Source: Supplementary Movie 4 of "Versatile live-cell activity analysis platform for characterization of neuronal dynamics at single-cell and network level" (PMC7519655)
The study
The authors build a microelectrode array chip with 19,584 electrodes (18 µm pitch, 1.8 × 3.5 mm) that records from all electrodes at once (11.6 kHz per electrode), and test it on various neuronal cultures and tissues, without dyes or labels.

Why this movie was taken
It is the example of a 3D, tissue-like culture. Human iPSC-derived dopaminergic neurons were grown on a SCAD device, a nanofiber scaffold (3–4 cell layers, about 50 µm thick), which was pressed onto the array with a membrane. This is a voltage map, not an optical image: raw, non-averaged data, band-pass filtered at 0.3–3 kHz. Colour gives extracellular voltage, from 0 µV (dark blue) to −60 µV (yellow). Axes are position in µm; the panel covers about 0–1,780 µm in X and 2,000–3,450 µm in Y, so only part of the array. The clock above the map is in ms, running from 0 to about 52 ms. No stimulus is mentioned.

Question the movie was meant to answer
What electrical activity can be seen in the unaveraged recording, and how is it distributed over space and time?

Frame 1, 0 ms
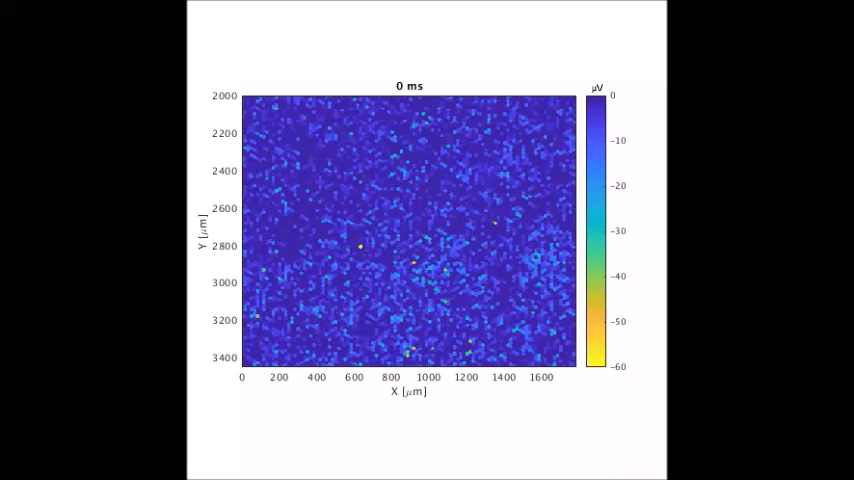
The culture is a tissue-like layer of human iPSC-derived dopaminergic neurons, three to four cells deep on nanofibers and pressed against the electrodes. When a neuron fires, voltage-gated sodium channels open, most densely at the axon initial segment in many neurons. The inward current leaves the nearby extracellular fluid briefly negative, and the 0.3–3 kHz band keeps these millisecond spikes while removing most slow synaptic potentials. Electrodes 18 µm apart can sample one neuron's field at several points, and perhaps its axon, though signals fall off steeply with distance, so cells touching the array should dominate. With no stimulus mentioned, the recording asks which neurons fire spontaneously, where, and whether they fire together.

At 0 ms the network shows no clear collective discharge: most sites sit within about 0 to −20 µV, a patchwork expected mainly from unaveraged noise. A few scattered sites reach about −40 to −60 µV, each one or two electrodes wide; these could be spikes from closely apposed neurons or merely noisy electrodes, and one instant cannot separate them. Two broader patches, one central and one toward a lateral edge, look slightly more negative, possibly from weak or beginning activity in several cells. A real spike should spread over neighbouring electrodes and fade within a millisecond or two.

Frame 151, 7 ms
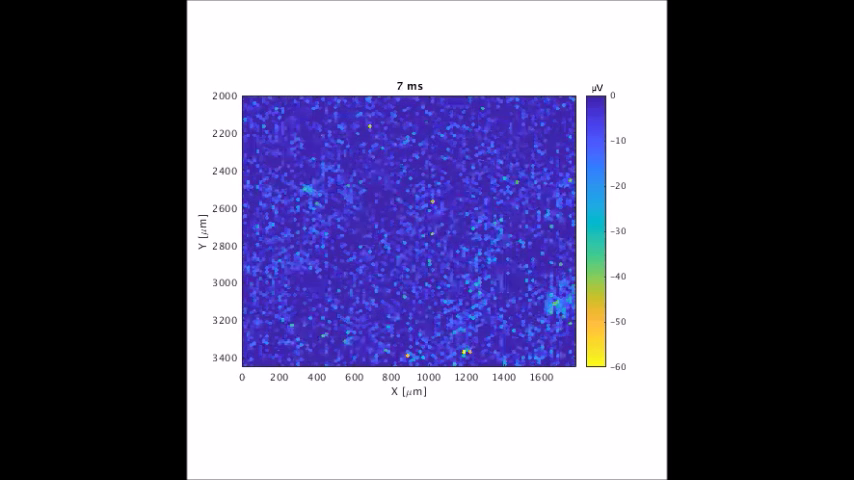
Volleys of spikes run through the neurites along oblique paths, instead of scattered neurons firing in place. Just after 1 ms two volleys start in the middle of the mapped area and travel side by side, about 240 µm apart, toward the lower border while slanting away from one lateral edge, here called the outer edge. Each reaches roughly −30 to −45 µV and covers about 375–390 µm in 1.0–1.4 ms, or 0.3–0.35 m/s. A third, the strongest, enters from the outer edge near 2.7 ms, deepens to about −50 µV and runs 700–800 µm to the lower border by 4.1 ms, at roughly 0.5–0.6 m/s.

Such steady movement fits action potentials in unmyelinated axons; cortical axons conduct at 0.1–2 m/s (PMC10444024). SCAD fibers are aligned in one direction, or in two at a 15-degree angle (PMC9768978), so the scaffold probably steers these axons.

The tissue behind each volley sits unusually evenly at or above 0 µV, perhaps the positive phase from outward potassium current or filter rebound. Activity is sparse at 5–6 ms; by 7 ms a small edge patch and a faint distant one are active.

Some single-electrode signals near the lower border recur without spreading, so I now favour noisy electrodes there.

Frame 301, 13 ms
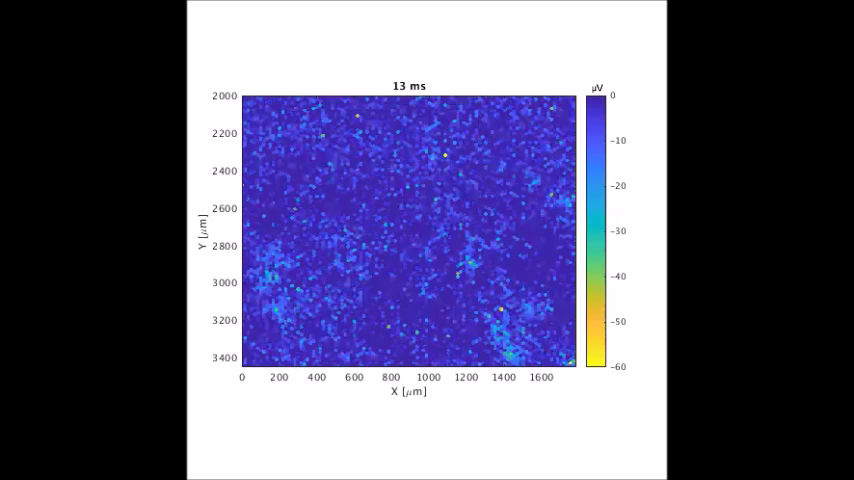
The neurons move from sparse firing into a cluster of near-coincident volleys, the densest activity so far. Until 9 ms only faint patches and two compact discharges appear: an eight-electrode one at 7.4 ms (about −40 µV) and another on the opposite side near 9 ms (about −35 µV). Both flare and fade nearly in place, as a closely apposed soma, initial segment or short stretch of axon might.

From 9.4 ms a volley in the middle runs nearly 900 µm toward the lower border in 2.3 ms, on the familiar diagonal at about 0.4 m/s. Another, nearer the outer edge, starts toward the same border and reaches about −50 µV at 10.5 ms, then bends toward that edge and fades after 11 ms. At 10.7 ms a compact spike, only about 60–90 µm wide and −40 to −54 µV, sets off across this stream toward the outer edge. It covers some 450 µm by 12.8 ms, at about 0.2 m/s, through an evenly quiet zone. Its small size and separate heading suggest one axon close to the electrodes.

Quiet tissue lies ahead of some volleys, as return current before an approaching spike would produce, so the earlier rebound explanation is incomplete. Near 12.7 ms further groups fire by the lower border, more likely different neurons than early refiring ones.

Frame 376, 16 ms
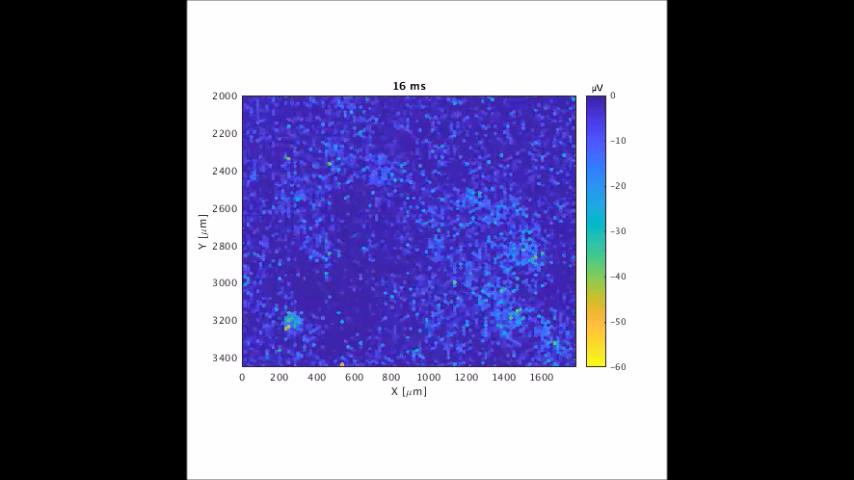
The compact spike that set out across the stream goes on toward the outer edge while other neurons fire in small, shifting groups; by 16 ms activity is more widespread but mostly weaker. The spike is faint near 13 ms, recovers to about −30 to −36 µV at 14.2 ms and is last followed at 15 ms, about 380 µm farther on. Since 10.7 ms it has covered nearly 850 µm at about 0.2 m/s, slower than the volleys on the main diagonal. A path this long and narrow favours conduction in one axon, which may lie nearer to and farther from the electrodes along its course, over neighbours firing in turn.

A lower-border group active at 13 ms turns evenly quiet at 14 ms, while a previously quiet area near the edge becomes active, supporting positive phases both before and after spikes.

At 16 ms, patchy negativity of about −10 to −25 µV spans several hundred micrometres on the outer side, while a compact site on the other reaches about −30 µV or more. The broad region probably sums loosely timed spikes from many neurites or deeper cells; the compact site suggests a closely apposed source. A quiet zone between them argues against array-wide synchrony.

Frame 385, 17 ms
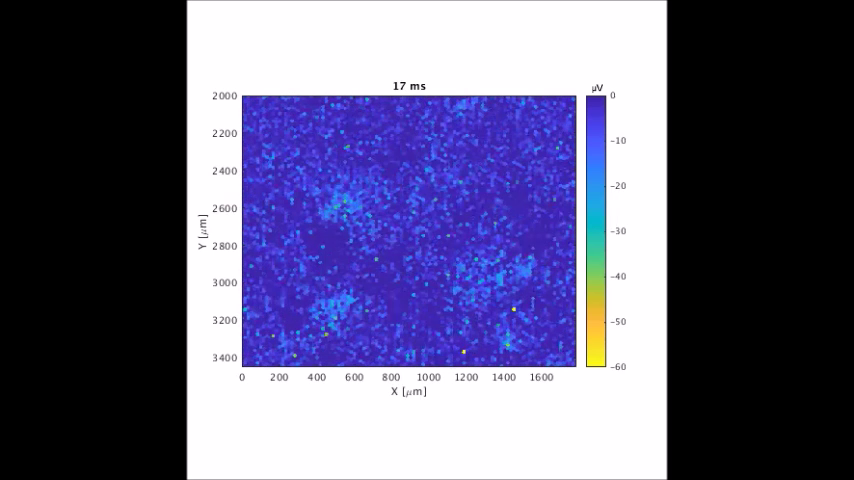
Another volley runs down the main diagonal, now in the inner half of the mapped area, where a broad patch of about −10 to −30 µV shifts roughly 250 µm and stays coherent as it moves. At the array's sampling rate this step takes only about 0.4 ms, so the apparent speed is near 0.6 m/s, faster than most earlier volleys. Neighbouring fibers firing slightly in turn could exaggerate it. The volley enters tissue that was evenly quiet at 16 ms, as expected if outward current precedes an arriving spike; other studies find neuritic spikes positive, then negative, then positive again (PMC5021702).

The compact lower site fades, and a wider patch forms about 200 µm away, toward the outer edge, inside the former quiet zone. This may be a spike conducted across the main heading, or other neurons firing. On the outer side, the broad activity breaks into smaller groups.

A spike moving at such speeds occupies hundreds of micrometres of axon, so patch width need not mean several somata. Roundish patches, rather than thin lines, probably reflect several fibers or branches conducting together.

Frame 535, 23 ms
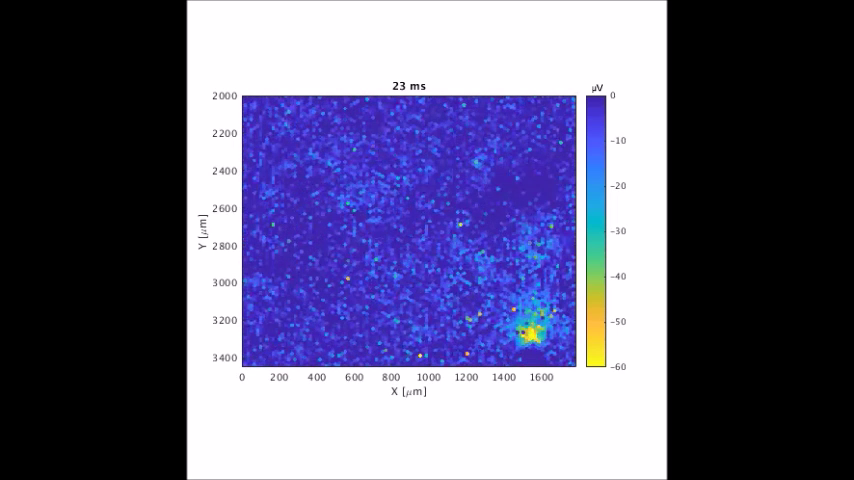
The volleys run on, the network then quietens, and one site near the outer corner fires the strongest discharge of this interval. The inner volley continues down its diagonal until about 17.6 ms, so its conduction can be followed. Near the outer edge, groups move toward the lower border from 18 ms and strengthen there: one reaches about −35 µV by the corner at 19.3 ms and another about −40 µV at the border at 19.7 ms. Activity thins at 20–21 ms.

The lull is broken by two discharges that hardly move. One, about 110 µm wide and −40 µV, flares near 21.5 ms on the outer side; a smaller one fires beside the opposite edge near 22.4 ms. They probably come from somata or initial segments near the electrodes.

At 23 ms, a core about 100–150 µm wide comes within a few microvolts of the −60 µV scale limit or passes it, so its true peak may be larger. It stood near background a quarter of a millisecond earlier, as expected for fast sodium-channel opening, and it too appears in place. An initial segment pressed close to the electrodes, or several neighbours spiking together, could produce it. Weaker negativity extends about 500 µm along the edge at the same moment, perhaps in co-firing neurites. Evenly quiet zones at both ends fit outward return current.

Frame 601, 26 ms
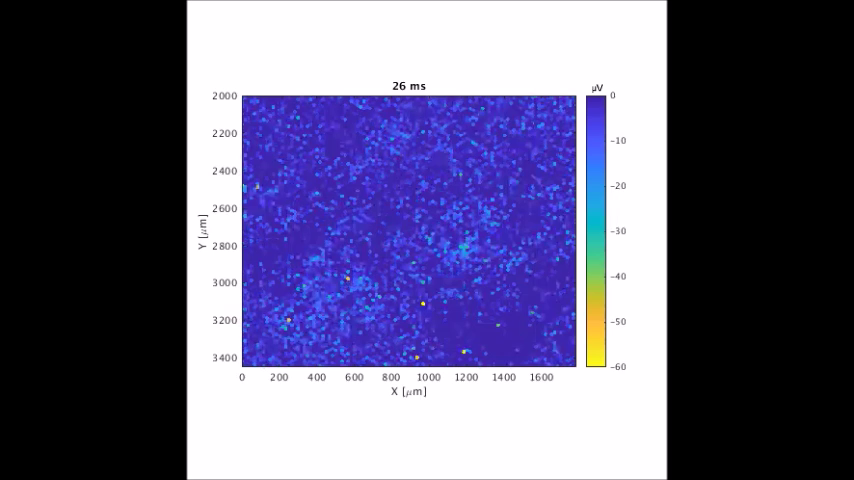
The discharge near the outer corner ends almost where it began, while a separate volley already under way carries spikes inward. The core falls from its peak to near background within about a quarter of a millisecond, and its site then turns evenly quiet, probably because outward potassium current repolarises the membrane. A weaker patch, about −20 to −28 µV, moves steadily down the main diagonal to the lower border, covering roughly 500 µm by 24.8 ms at about 0.3 m/s. It can be traced back to a group some 450 µm from the core that was active at the same moment, so the core cannot be its source at this speed. Shared input or chance timing could explain their coincidence. A short-lived patch between the core and the border near 23.6 ms may be a spike that did leave the core.

Other neurites fire too: a compact spike on the opposite side peaks at about −40 µV near 23.5 ms, and another volley in the outer half covers nearly 300 µm on the same diagonal from 25 to 26 ms. A lower-border group peaks at 25.5 ms after arriving from farther up the outer side, and a wide quiet zone follows it. By 26 ms only weak patches remain.

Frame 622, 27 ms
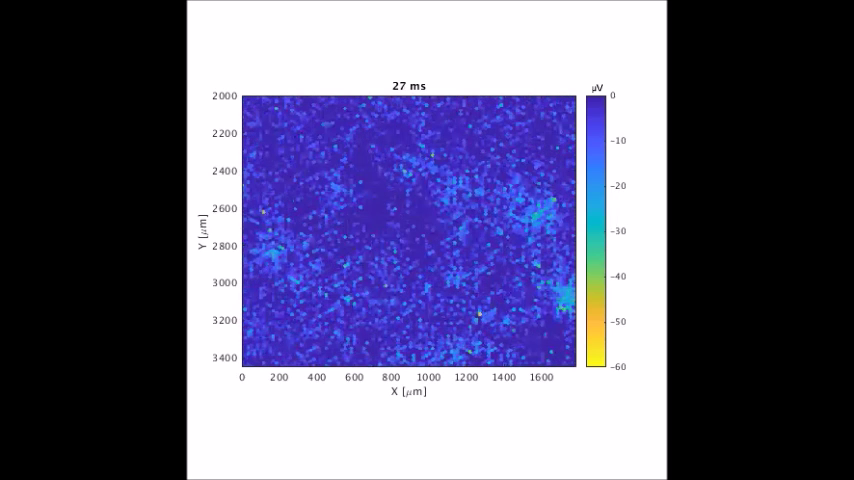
After the weak activity at 26 ms, two volleys near the outer edge travel in nearly opposite directions, probably along separate axons or bundles. One patch, reaching about −20 to −30 µV, shifts smoothly for roughly 230 µm toward that edge and away from the lower border in about 0.6 ms, against the main stream. The other appears at the edge itself and slides about 130 µm toward the outer corner in about 0.3 ms, following the usual heading, ahead of a zone that is still evenly quiet, as return current before a spike would give. Both move at about 0.3–0.4 m/s, matching earlier conducted spikes and favouring unmyelinated propagation over chance firing of neighbours. Axons laid along one set of fibers can point either way, so opposed headings suit an aligned scaffold, though a spike spreading both ways from one starting site remains possible.

On the opposite side, a fainter patch seems to drift with the main stream, but noise makes that less certain. A quiet zone several hundred micrometres wide lies between the two sides, so the network is active regionally, without array-wide synchrony.

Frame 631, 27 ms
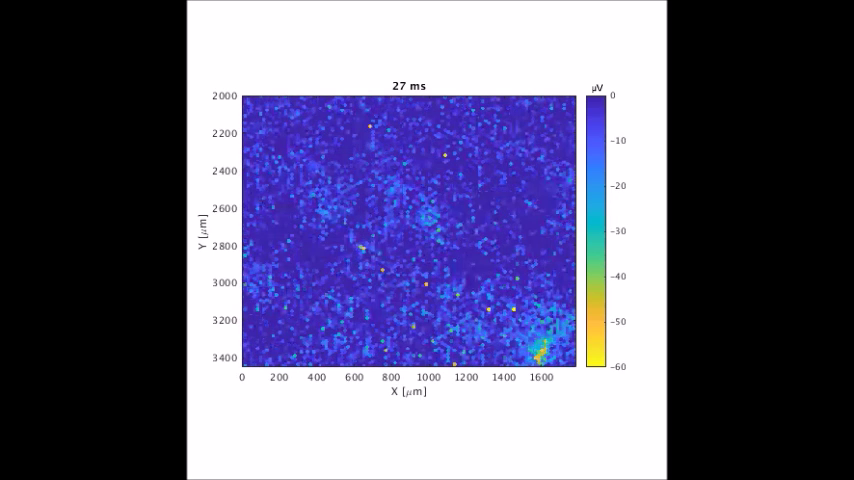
The edge volley turns the outer corner and gains strength as it enters the zone that was evenly quiet, again as expected if return current precedes a spike. Over roughly 0.4 ms (estimated from the movie's pace), its negativity shifts about 300 µm from the edge toward the lower border, with its core deepening from about −30 to −50 or −60 µV. That is near 0.8 m/s, faster than my earlier 0.3–0.4 m/s. The growth could mean an axon running closer to the electrodes, fibres converging, or a nearby neuron starting its own spike, which would exaggerate the apparent speed. The core lies near the 23 ms discharge site, but about 4 ms is short for one neuron to refire, so a different axon or cell is likelier.

The other edge volley fades and its surroundings become quiet. Weaker patches in the middle and on the far side drift along a similar diagonal, partly filling the former quiet gap; nanofibers may be aligning the axons.

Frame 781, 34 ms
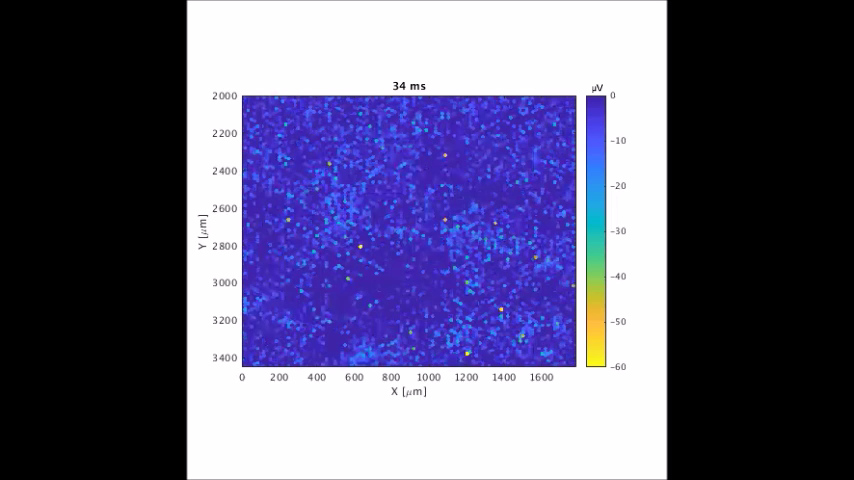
The neurons pass through a weaker stretch of firing, then several volleys cross the tissue in parallel. The corner discharge is gone by 28 ms, when a compact volley on the opposite side, about −30 µV, runs down the main diagonal for nearly 500 µm, fading by 29 ms at about 0.3 m/s. Only faint patches remain at 29–30 ms.

Near 31 ms two new volleys start in the middle of the mapped area, almost 500 µm apart, and hold similar headings toward the lower border. The inner one deepens to about −35 µV at 32.7 ms and fades as it nears the opposite edge by 33.2 ms. The other can be followed without a break for about 1 mm, from 31 to 33.5 ms, reaching roughly −30 to −35 µV near the border. Both average about 0.35–0.4 m/s. Such long, steady paths fit spikes in unmyelinated axons much better than unrelated neurons firing in turn, and the parallel headings support fibers guiding the axons.

At 34 ms a broad quiet zone covers tissue between and behind these paths, consistent with repolarising outward current, while weaker patches surround it. The firing is still regional, not array-wide.

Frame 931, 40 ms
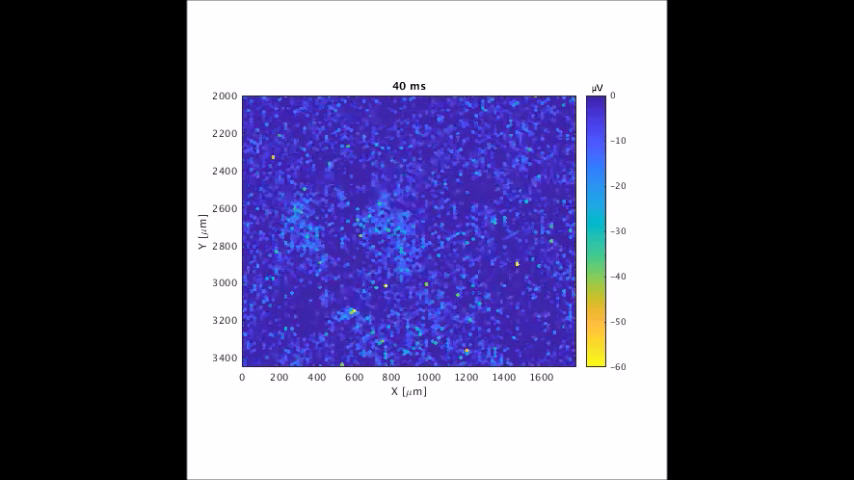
The neurons recover from a brief lull into the strongest firing of this interval, with volleys on the main diagonal and some spikes running against it. A compact discharge of about −40 µV flares almost in place at 34.1 ms, broad weak groups follow, and little remains just before 36 ms. From 36 ms three volleys run toward the lower border together. The outermost, about −30 µV, reaches the border by 37.7 ms at about 0.4 m/s; those in the middle move at roughly 0.2–0.3 m/s, one deepening to about −30 µV near 37.4 ms.

By 38 ms two groups fire inside a wide quiet zone on the opposite side, each about −30 to −35 µV. One stays nearly in place by the lower border, suggesting a closely apposed source. The other shifts inward and away from that border, against the stream, as a fainter patch nearby also does by 39 ms. Axons pointing both ways along the same fibers would explain this. Near the outer edge another volley follows the usual heading at 39–40 ms.

At 40 ms weak patches lie close to where two stood at 35 ms. Dopaminergic neurons usually fire only a few times per second, so different axons sharing a route are likelier than the same cells refiring.

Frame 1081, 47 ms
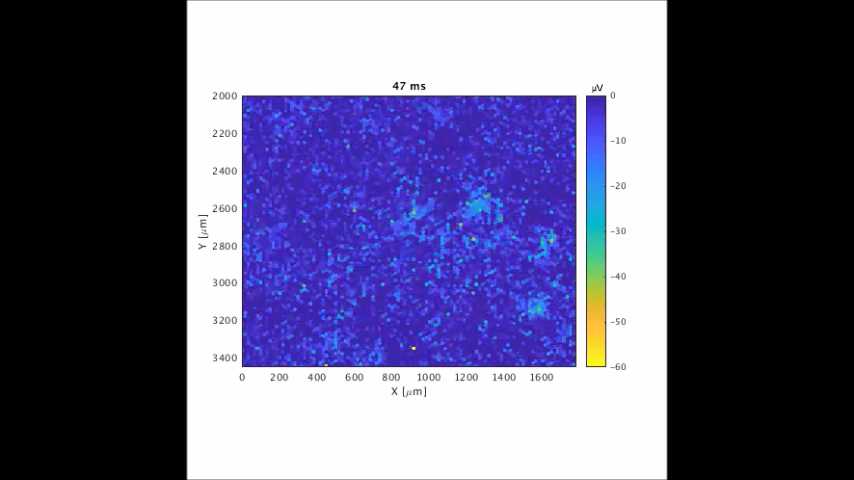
Several volleys run through the tissue at once and build the busiest stretch of the interval, and then a strong spike travels back against the stream. Sparse groups at 41 ms give way to three volleys by 42 ms. The outer one starts at about −30 µV, deepens to about −40 to −60 µV by 43–44 ms, and runs over 500 µm inward and toward the lower border by 44.3 ms, at about 0.25 m/s. A middle volley covers about 900 µm from 41.8 to 44.9 ms at 0.3 m/s, reaching about −40 µV near the border. A third follows the same diagonal on the opposite side at about 0.4 m/s. Quiet zones trail these paths, as repolarising outward current behind a travelling spike would produce.

From 44.7 to 46.1 ms a patch retraces much of the outer route in reverse, about 500 µm away from the lower border at 0.35–0.4 m/s, peaking at about −45 µV or more. It passes the first volley's path within about 3 ms, short for one neuron to refire, so a neighbouring axon pointing the other way is likelier.

By 46–47 ms weaker groups lie near the edge and farther inward: no single path, and still no array-wide discharge.

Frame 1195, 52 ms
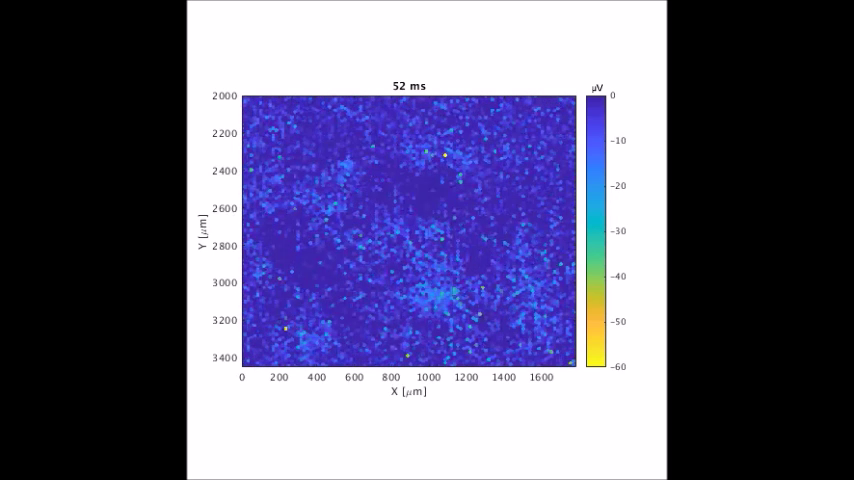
The neurons drop into another lull and then send two more volleys, one on each side, so the recording ends with conducted activity still crossing separate regions rather than one array-wide discharge. Around 47 ms an edge group runs to the lower border while a compact spike moves inward through the middle. At 48 ms only weak patches remain, and a quiet zone covers the strongest inner site of 47 ms, as repolarising outward current would produce.

From 48.5 ms a volley on the opposite side runs down the main diagonal. A second there passes 300–350 µm from that edge at 50 ms, deepening to about −40 to −45 µV, and fades beside the edge near 51 ms. Also at 50 ms a double-cored volley about 1 mm away, in the outer half, reaches about −30 to −45 µV. Conduction at 0.3 m/s would need over 3 ms to link these sides, so independent firing or shared input is likelier.

The outer volley can be followed on: it weakens to about −15 to −27 µV, broadens and reaches the inner area by the end, nearly 700 µm in about 2 ms, at 0.33 m/s. The broad inner patch of the last frames is therefore probably this same volley, its spikes spreading out in time among several neurites.

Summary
Human dopaminergic neurons, layered on nanofibers and pressed against electrodes, fire without any stimulus mentioned. Sodium entering a spiking neuron makes the fluid outside briefly negative, so each negative patch marks firing cells or neurites. At 0 ms mostly noise is visible. From 1 ms on, most activity travels: patches move obliquely toward the lower border, slanting away from the outer edge, typically at 0.3–0.4 m/s, as expected for unmyelinated axons. About seven in ten clearly moving patches keep to this heading; the rest run against it (26–27, 38–39 and 45–46 ms) or across it, above all one compact spike that crosses nearly 850 µm from 10.7 to 15 ms at 0.2 m/s. Other discharges flare almost in place (7.4, 9, 21.5, 22.4 and 23 ms), the last near −60 µV. Volleys cluster around 2–4, 10–12, 27, 37–38, 42–46 and 50–51 ms, with sparse stretches near 5–8, 20–21, 26, 29–30, 35, 40 and 48 ms. Zones at or above 0 µV lie ahead of and behind many of them. The mapped area never fires all at once.

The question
Largely answered. Raw, unaveraged data show spikes as local negativities spanning many adjoining electrodes, and reveal their conduction: single volleys can be followed for 0.5–1 mm, best at 1–4, 9–12, 31–34, 42–45 and 49–51 ms. Activity is spread over much of the mapped area but regional, with several volleys often crossing at once and brief lulls between them. One shared heading prevails in each third of the recording. The movie cannot assign volleys to single neurons, show synaptic links, or give firing rates from 52 ms. Isolated one-electrode signals, some recurring on the same electrodes, are probably noise.

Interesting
1. Volleys share one axis and mostly one direction along it. SCAD fibers are aligned in one direction, or in two at a 15-degree angle (PMC9768978), so they probably guide the axons. Why most spikes run one way is unknown; more cell bodies on one side would explain it. Confidence is high for the shared heading, moderate for fiber guidance. Axon and fiber staining, and rotated or random scaffolds, would test it.

2. Tissue tends to be at or above 0 µV both about 0.7 ms before and 1 ms after a spike passes. Neuritic spikes are positive, negative, then positive in other cultures (PMC5021702), as return and potassium currents would produce. Confidence is moderate, because the scale hides positive values and filtering can create rebound. Full-range, wider-band traces with potassium-channel blockers would test the trailing phase; tetrodotoxin should abolish both.

3. Spikes recur on nearby routes within 3–4 ms, sometimes in reverse (23 and 27 ms; 43 and 46 ms), though dopaminergic neurons usually pace slowly. Many axons, pointing both ways, may share fibers. Confidence is low to moderate. Spike sorting over minutes, with and without glutamate-receptor blockers, would separate shared synaptic drive from independent pacing.

